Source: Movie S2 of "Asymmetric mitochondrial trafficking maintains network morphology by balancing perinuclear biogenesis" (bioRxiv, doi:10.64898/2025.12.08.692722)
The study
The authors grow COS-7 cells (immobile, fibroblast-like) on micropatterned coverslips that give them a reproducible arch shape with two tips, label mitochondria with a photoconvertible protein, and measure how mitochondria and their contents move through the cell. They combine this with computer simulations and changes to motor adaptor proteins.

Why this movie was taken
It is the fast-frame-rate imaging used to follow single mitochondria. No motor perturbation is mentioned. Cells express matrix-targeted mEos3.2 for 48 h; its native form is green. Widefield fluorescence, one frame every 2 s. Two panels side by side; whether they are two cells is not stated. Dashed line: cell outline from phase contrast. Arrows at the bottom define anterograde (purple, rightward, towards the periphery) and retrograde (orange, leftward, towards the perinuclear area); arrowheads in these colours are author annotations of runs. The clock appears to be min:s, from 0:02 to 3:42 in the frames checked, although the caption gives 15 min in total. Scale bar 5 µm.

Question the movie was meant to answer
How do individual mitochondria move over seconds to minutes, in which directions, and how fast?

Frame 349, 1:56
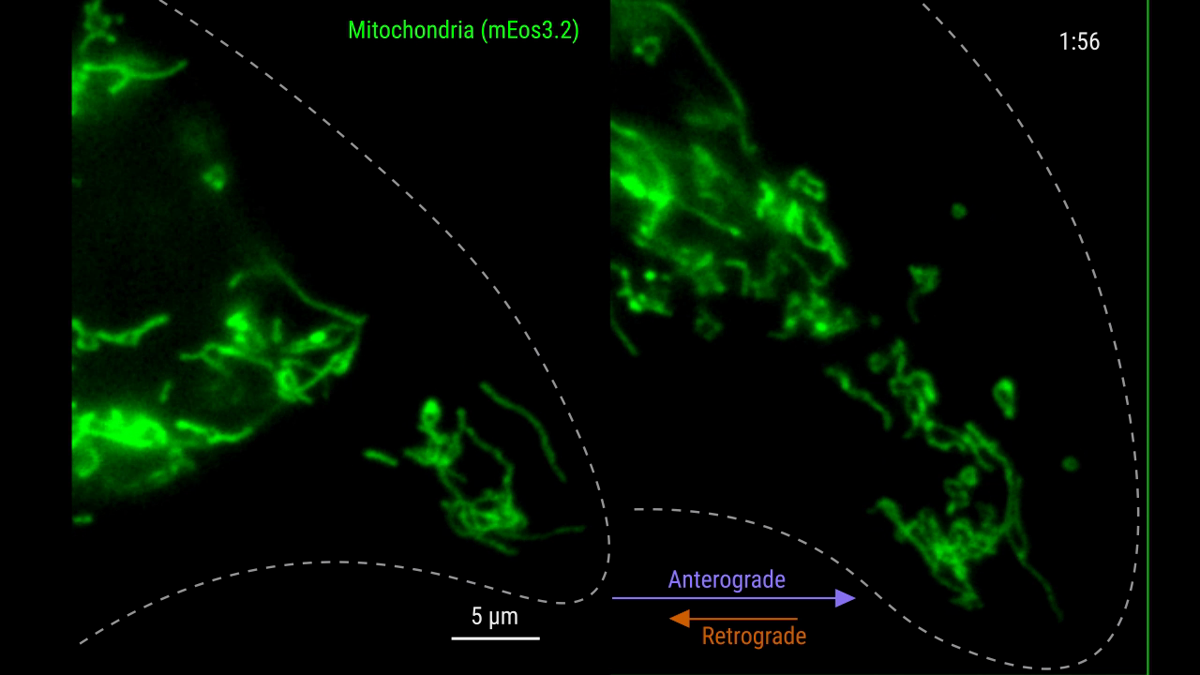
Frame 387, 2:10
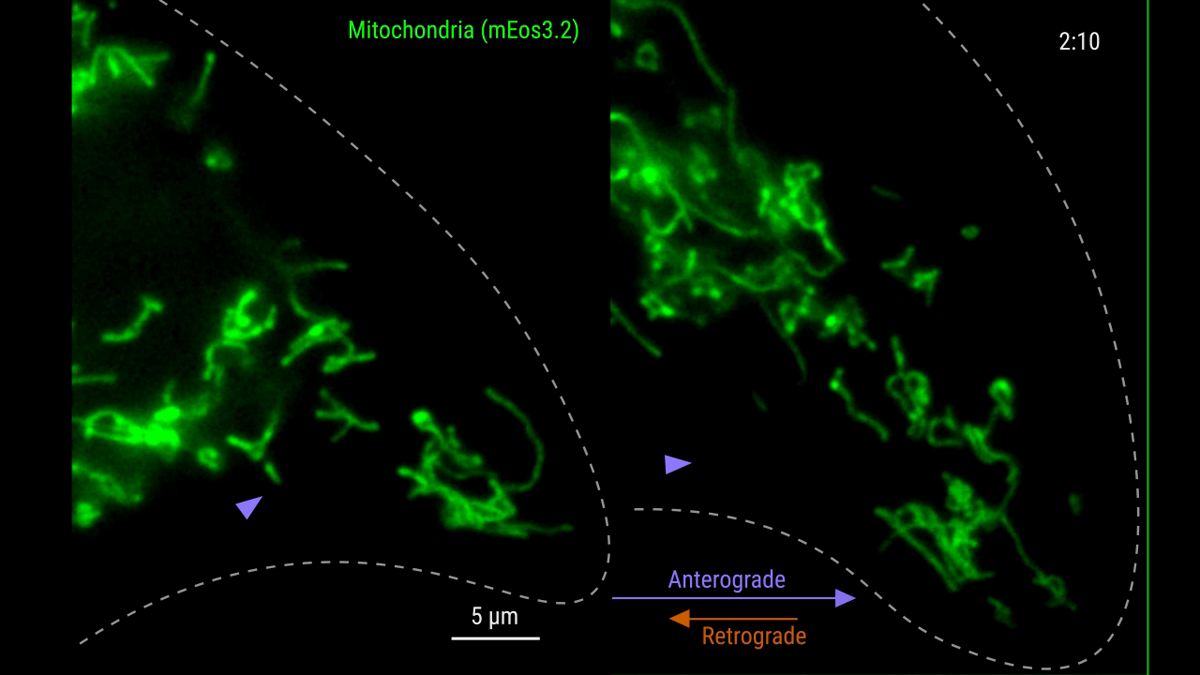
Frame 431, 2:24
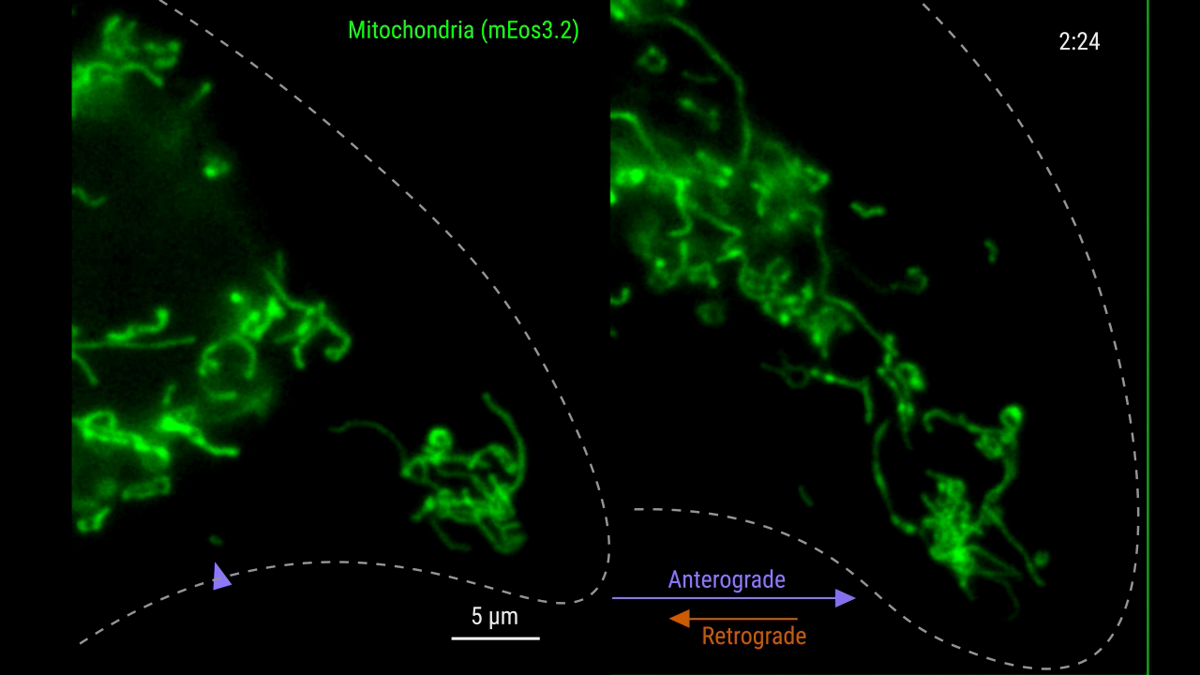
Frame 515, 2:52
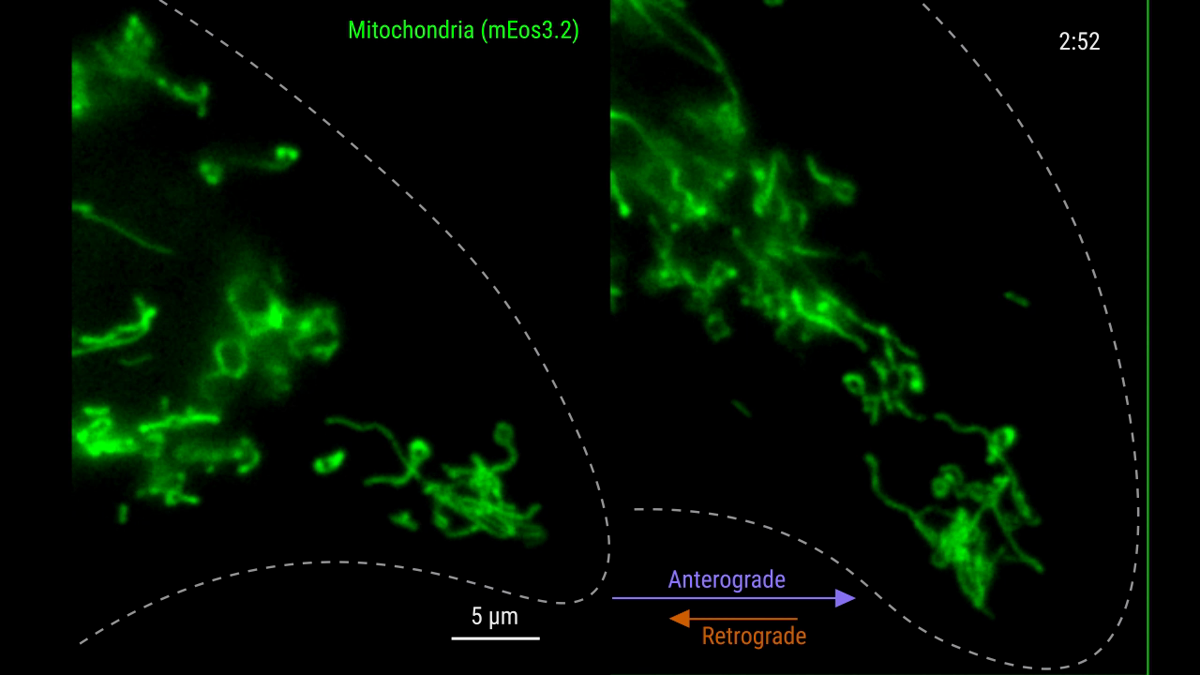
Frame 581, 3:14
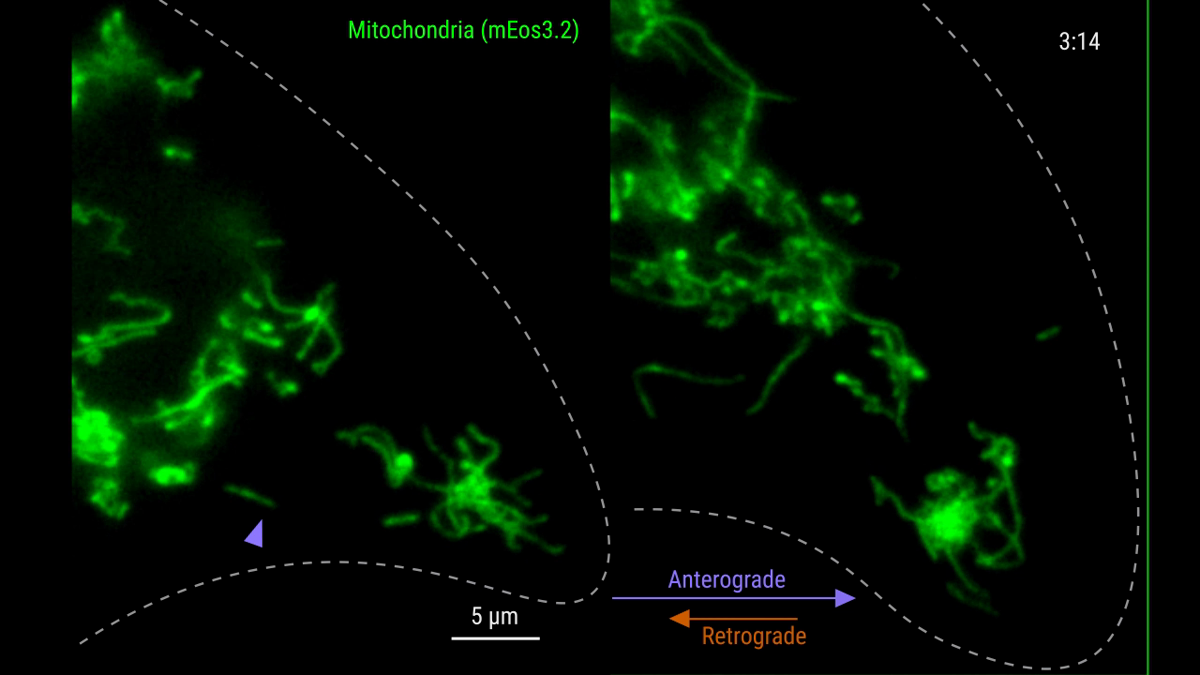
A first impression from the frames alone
Concave edge works as a two-way corridor for small mitochondria, while convex-edge mitochondria mostly stay put. Seen: from frame 387 on, many author-marked runs of small separate mitochondria lie in the sparse strip beside the concave edge, outward (frames 422-460, 581-594) and inward (frames 403, 498). In the second panel successive small mitochondria use nearly the same strip in both directions. Isolated mitochondria by the convex edge mostly rotate or change shape with little travel. Exceptions are the inward run around frames 403-422 and the outward one near frame 671. Inference: the concave side may hold straighter or more uniformly oriented microtubules, or fewer tethers, so cell shape would sort mobility by side. Low density there also makes runs easier to see and mark.

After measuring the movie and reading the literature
Brief mitochondrial traffic beside a cell's concave edge
In one movie of arch-shaped cells, nine of the authors' seventeen marked mitochondrial runs lie beside the inward-curving edge and three near the outward-curving edge, but the difference in movement rests on very few mitochondria, is clear only in the second part of the movie, and has no imaged cause.

The tests that would settle this could not be run: many fast movies, and images of microtubules. There is one suitable movie with two panels. Movie S1 gave the opposite direction, but is too slow and too unequal in occupancy to count.

Small mitochondria do run beside the concave edge. Nine of the authors' 17 arrowheads lie within 3.5 um of it and three near the convex edge; in the reader's window it is eight of nine. The pictures show genuine movement: a rod leaves the network and slides tipward at frames 577-589, another crosses the right panel at 441-471, and two move inward at 493-507. The authors marked these runs themselves and report both directions in Fig. 1.

The general rule is not established. Per track, 4 of 17 concave and 5 of 27 convex mitochondria made a displacement over 3 um; the gap appears only per minute, because convex residents stay in view longer. Pooled, median net displacement over eight kept frames was 1.50 um concave (14 tracks) and 0.66 um convex (13), with permutation p of 0.006-0.024; a narrower, size-matched comparison of 4 and 4 tracks gave p=0.15, and in the left panel the matched fraction of large steps was equal. A measurement without linking splits at frame 387: afterwards 0.54 versus 0.26 (left) and 0.92 versus 0.37 (right); before it 0.26 versus 0.20 and 0.10 versus 0.35, reversed in the right panel. That early right-panel value rests on few objects, and one long mitochondrion that did move there was excluded by size. The split is the reader's own window, so the later contrast is partly selected.

Other parts need correcting. Convex mitochondria travel: one drifts 8.3 um without an arrowhead. The concave band is not the emptier one. 'Two-way' is weak: six out and three in, much like the rest, and one inward run appears to be the same mitochondrion returning. In the right panel movement is larger across the strip than along it.

My reading, a judgement rather than a tested result, is a small sample of ordinary outward runs set against a few long-lived convex residents. Edge-aligned microtubules remain possible: concave edges of epithelial sheets carry parallel bundles, though mitochondria showed no apparent difference there, and rim-parallel microtubules occur in round cells too. The cause is untested.

The paper was not found to analyse side; its kymographs average across the width. The movie's clock runs about four times slower than its caption, so speeds read from it need checking.

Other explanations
1) Edge-aligned microtubules on the concave side. For: PMC12527913 reports thick bundles parallel to concave edges, perpendicular microtubules at convex edges, in MDCK sheets; left-panel concave displacement is mainly along the edge (1.35 vs 0.51 um). Against: right-panel displacement is larger across the edge (2.41 vs 1.73 um); effect not steady in time. Test needed, microtubule imaging, cannot be run. 0.15.
2) Proximity to source: the concave flank lies on the route from perinuclear cluster to tip; the convex band is off it. For: runs start at the network. Test needed, matching by distance from the cluster, not run. 0.15.
3) Tethering at the convex edge. For: residents tracked for up to 276 kept frames. Against: they drift up to 8 um. Untested. 0.05.
4) Annotation or detection bias. It can inflate the arrowhead count, since unmarked convex movers exist; it does not account for the tracking-free contrast after 387. Contributes rather than competes.

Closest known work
Nearest: PMC12527913 (opened). MDCK gap edges: microtubules parallel and bundled at concave edges, perpendicular at convex; mitochondria show no apparent difference in structure or organization. Same: edge curvature and organelles. Differs: epithelial sheets; the passages read do not report mitochondrial motility. What would be left as new is mitochondrial run frequency by edge of a single cell, which this movie does not establish.
PMC11697242 (opened): microtubules in circular micropatterned fibroblasts are radial inside and parallel to the rim; no concave edge, no mitochondria in the passages read.
PMC5793800 (opened): Miro/TRAK and mitochondrial distribution on Y-shaped patterns, by distance from centre, not side.
Seven searches showed no paper on mitochondrial runs by edge side; only titles and openings of most hits were seen.

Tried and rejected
Splice, repeat or drift: no duplicate kept frames and a regular frame-difference rhythm; drift was not measured separately. Density making concave runs easier to see: not supported. Dimness: the contrast after 387 persists with a lower re-detection threshold. Size: matching keeps the pooled direction but leaves very few tracks, and is null in the left panel for steps >2 um. Movie S1 as replicate: opposite direction but not comparable. Speeds: at 2 s per image the largest linked step of most tracks is about 0.3-0.9 um/s, below the paper's anterograde 1.81 um/s; at the clock's 0.5 s, about 1.2-3.5 um/s. My 60-pixel linking gate cuts off faster steps, so no error in the paper is claimed.

